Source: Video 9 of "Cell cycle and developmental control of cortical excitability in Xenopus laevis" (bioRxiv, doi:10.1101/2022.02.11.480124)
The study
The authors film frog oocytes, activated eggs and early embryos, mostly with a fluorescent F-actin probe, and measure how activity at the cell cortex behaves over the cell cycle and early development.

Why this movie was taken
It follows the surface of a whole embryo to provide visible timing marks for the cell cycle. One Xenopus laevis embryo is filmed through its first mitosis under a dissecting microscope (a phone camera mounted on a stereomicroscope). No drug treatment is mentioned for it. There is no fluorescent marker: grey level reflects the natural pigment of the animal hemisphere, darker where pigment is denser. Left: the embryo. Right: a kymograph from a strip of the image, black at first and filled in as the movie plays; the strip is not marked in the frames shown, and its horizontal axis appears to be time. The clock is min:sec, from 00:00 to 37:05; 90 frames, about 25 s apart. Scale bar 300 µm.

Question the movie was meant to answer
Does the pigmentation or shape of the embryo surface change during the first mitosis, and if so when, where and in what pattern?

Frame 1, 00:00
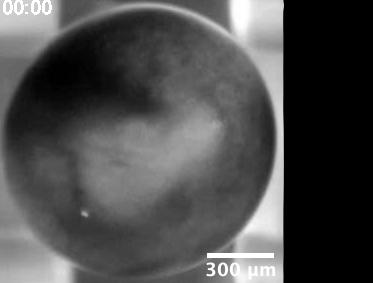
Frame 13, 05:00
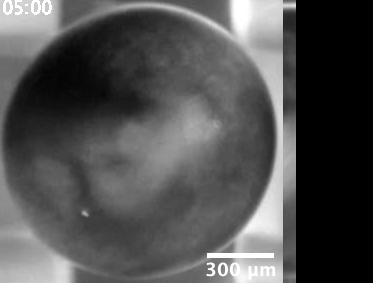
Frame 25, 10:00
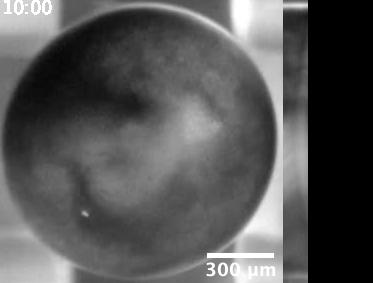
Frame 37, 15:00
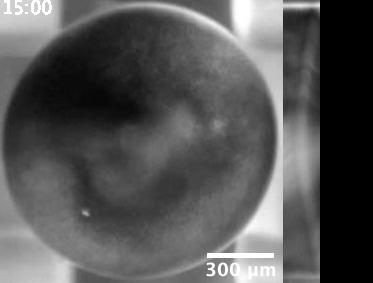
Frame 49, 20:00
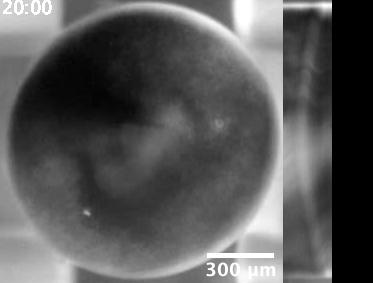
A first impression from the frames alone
An untreated embryo twists its animal cortex counterclockwise before mitosis, and the twist is switched off from the centre outward by the relaxation wave. The notes measured pigment circling the animal centre at about 1 to 2° per minute, faster near the centre. It stopped first at the centre and then farther out as the pale ring passed. Shear of this kind is hard to get from a rigid egg turning in its envelope. Chiral torsion has, as I recall, been described in drug-treated Xenopus egg cortex, so seeing it in an untreated cell with a cell-cycle-linked stop would matter for left-right asymmetry. A second reading is the first-cycle cortical rotation, in which microtubules move the cortex over the core and which is known to end near mitotic entry. Seen at a tilt, it could add to the apparent turning. The motion is seen; the torque and the switch are inferred.

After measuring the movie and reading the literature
Frog egg surface twists until mitosis begins
In the one frog embryo filmed this way, the pigmented surface turned steadily about the top of the cell before the first mitosis, and the turning stopped first at the centre and last at the rim, about two minutes before each region relaxed.

What could not be tested comes first. There is one pigment-filmed embryo (1 of 1 turns), its handedness is uncalibrated, no treatment separates actin from microtubules, and the onset was not filmed. In the paper's other movies I opened, 0 of 3 embryos turn. They were compressed under a coverslip and labelled for actin, two of them with nocodazole, so they do not refute the twist, but they give no support for its being general.

In this embryo the twist is real. The animal surface turns counterclockwise on screen from the first frame. The innermost 100 um turns at about 2.4 deg/min; from about 200 um outward the cap turns at 0.9-1 deg/min while the centre also contracts. Background features and synthetic controls argue against camera roll and tracking bias.

The way it ends is the striking part. The centre is at rest by about 4.4 min while the outer cap still turns at 0.95 deg/min; the rim stops at about 8-9 min. One rigid body cannot do this. The stop spreads at about 105 um/min. Local expansion, the relaxation wave, peaks a median 2.3 min after the local stop, so the stop leads relaxation and is not caused by its peak. Both may follow one mitotic-entry front, but their times do not correlate once radius is removed and their fitted origins differ, so that link is inferred. There is no unwinding, and later contraction is nearly radial.

The engine is untested. Microtubule-driven cortical rotation is the serious rival: mitotic entry is known to arrest it with a visible surface wave, the speed, about 10 um/min at the equator, is of that order, and the nocodazole embryo does not turn. Against its ordinary form, the measured axis lies 16-23 degrees from the likely animal pole, where about 90 is expected. I favour a twist of the cortical shell about the animal pole, at about 50%; an actomyosin origin rests on analogy only.

The source paper uses this movie for wave timing; Fig. 4D's central strip hides motion across it. The nearest paper opened says that slight anticlockwise torsion accompanies normal first cleavage and that a chemical enhances it. What is left as new is the pre-mitotic timing and centre-to-rim stop, and the 2006 paper I could not open may contain them.

Decisive test: uncompressed sibling embryos filmed in pigment from fertilisation, with nocodazole against formin or myosin inhibition, scoring handedness and local stop time.

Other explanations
(1) First-cycle cortical rotation or another microtubule-driven shift of cortex over core, about 25%. FOR: fitted speed about 10 um/min at the equator is of the order recalled for it; it is known to stop at first mitotic entry with a visible SCW, and MPF-provoked SCWs arrest it (PMC4227238); a nocodazole embryo shows no turning, though it was also compressed. AGAINST ordinary cortical rotation: its axis should be about 90 deg from the animal pole; the fitted outer-cap axis is 16-20 deg from the view, 16 deg from the stop-front origin and 23 deg from the furrow-fold hub, and the centre is faster. An unusual axis is not excluded. The animal pole is itself inferred; the furrow indents one limb first, so the egg is somewhat tilted.
(2) Rigid turning of the egg in its envelope, <5% alone, about 10% as a part. FOR: the outer cap alone is near-uniform and a rigid fit takes 65-74% of its variance. AGAINST: a rigid sphere fits 64% of all motion at first but 14-34% by frames 17-19; centre and rim stop about 4 min apart.
(3) Camera roll, drift, shading, tracking bias, <3%: background and synthetic controls.
(4) Settling after mounting, about 10%. FOR: motion is already under way at frame 1. AGAINST: it ends as an outward front, not a uniform slowing.

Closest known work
Nearest opened: PMC5104503 (review; passages opened), citing Danilchik, Brown & Riegert 2006, which I could not open: first Xenopus cleavage is accompanied by a slight anticlockwise torsion of the two blastomeres, and a chemical greatly increases an F-actin-dependent cortical torsion. Same: frog cortical twist, same apparent sense. Differs: here before the furrow (turning over by about 9 min, furrow about 22 min), no drug mentioned, outward stop front.
PMC4227238 (passages opened): cortical rotation stops at first mitotic entry with a visible SCW; MPF-provoked SCWs arrest it. Same: mitotic front arrests cortical motion. Differs: translation of the cortex, microtubule-driven.
PMC4269833 (passages opened; abstract): myosin-dependent chiral flow in the C. elegans zygote.
PMC5636809 (abstract only): Cdk1 gradient guides starfish SCWs.
PMC4791482 (passages): formin and frog left-right asymmetry; no egg torsion in passages read. PMC12504268 (passages) and PMC5891590: no frog egg torsion found.
Left as new: the pre-mitotic timing and centre-to-rim stop of a twist, in one embryo; both may be in the unread 2006 paper.

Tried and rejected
Rejected: a single rigid 3D rotation; camera motion and tracking bias; elastic twist with recoil. Came out against my reading: stop versus dilation within annuli, null; different fitted origins for stop and dilation fronts; no turning in 3 embryos of Movies 5 and 8. Not testable: second cycle in this movie, because furrow and blastomere motion dominate; handedness; drug tests; onset, which precedes frame 1. Ten literature searches gave no direct frog match, and the 2006 paper could not be read.

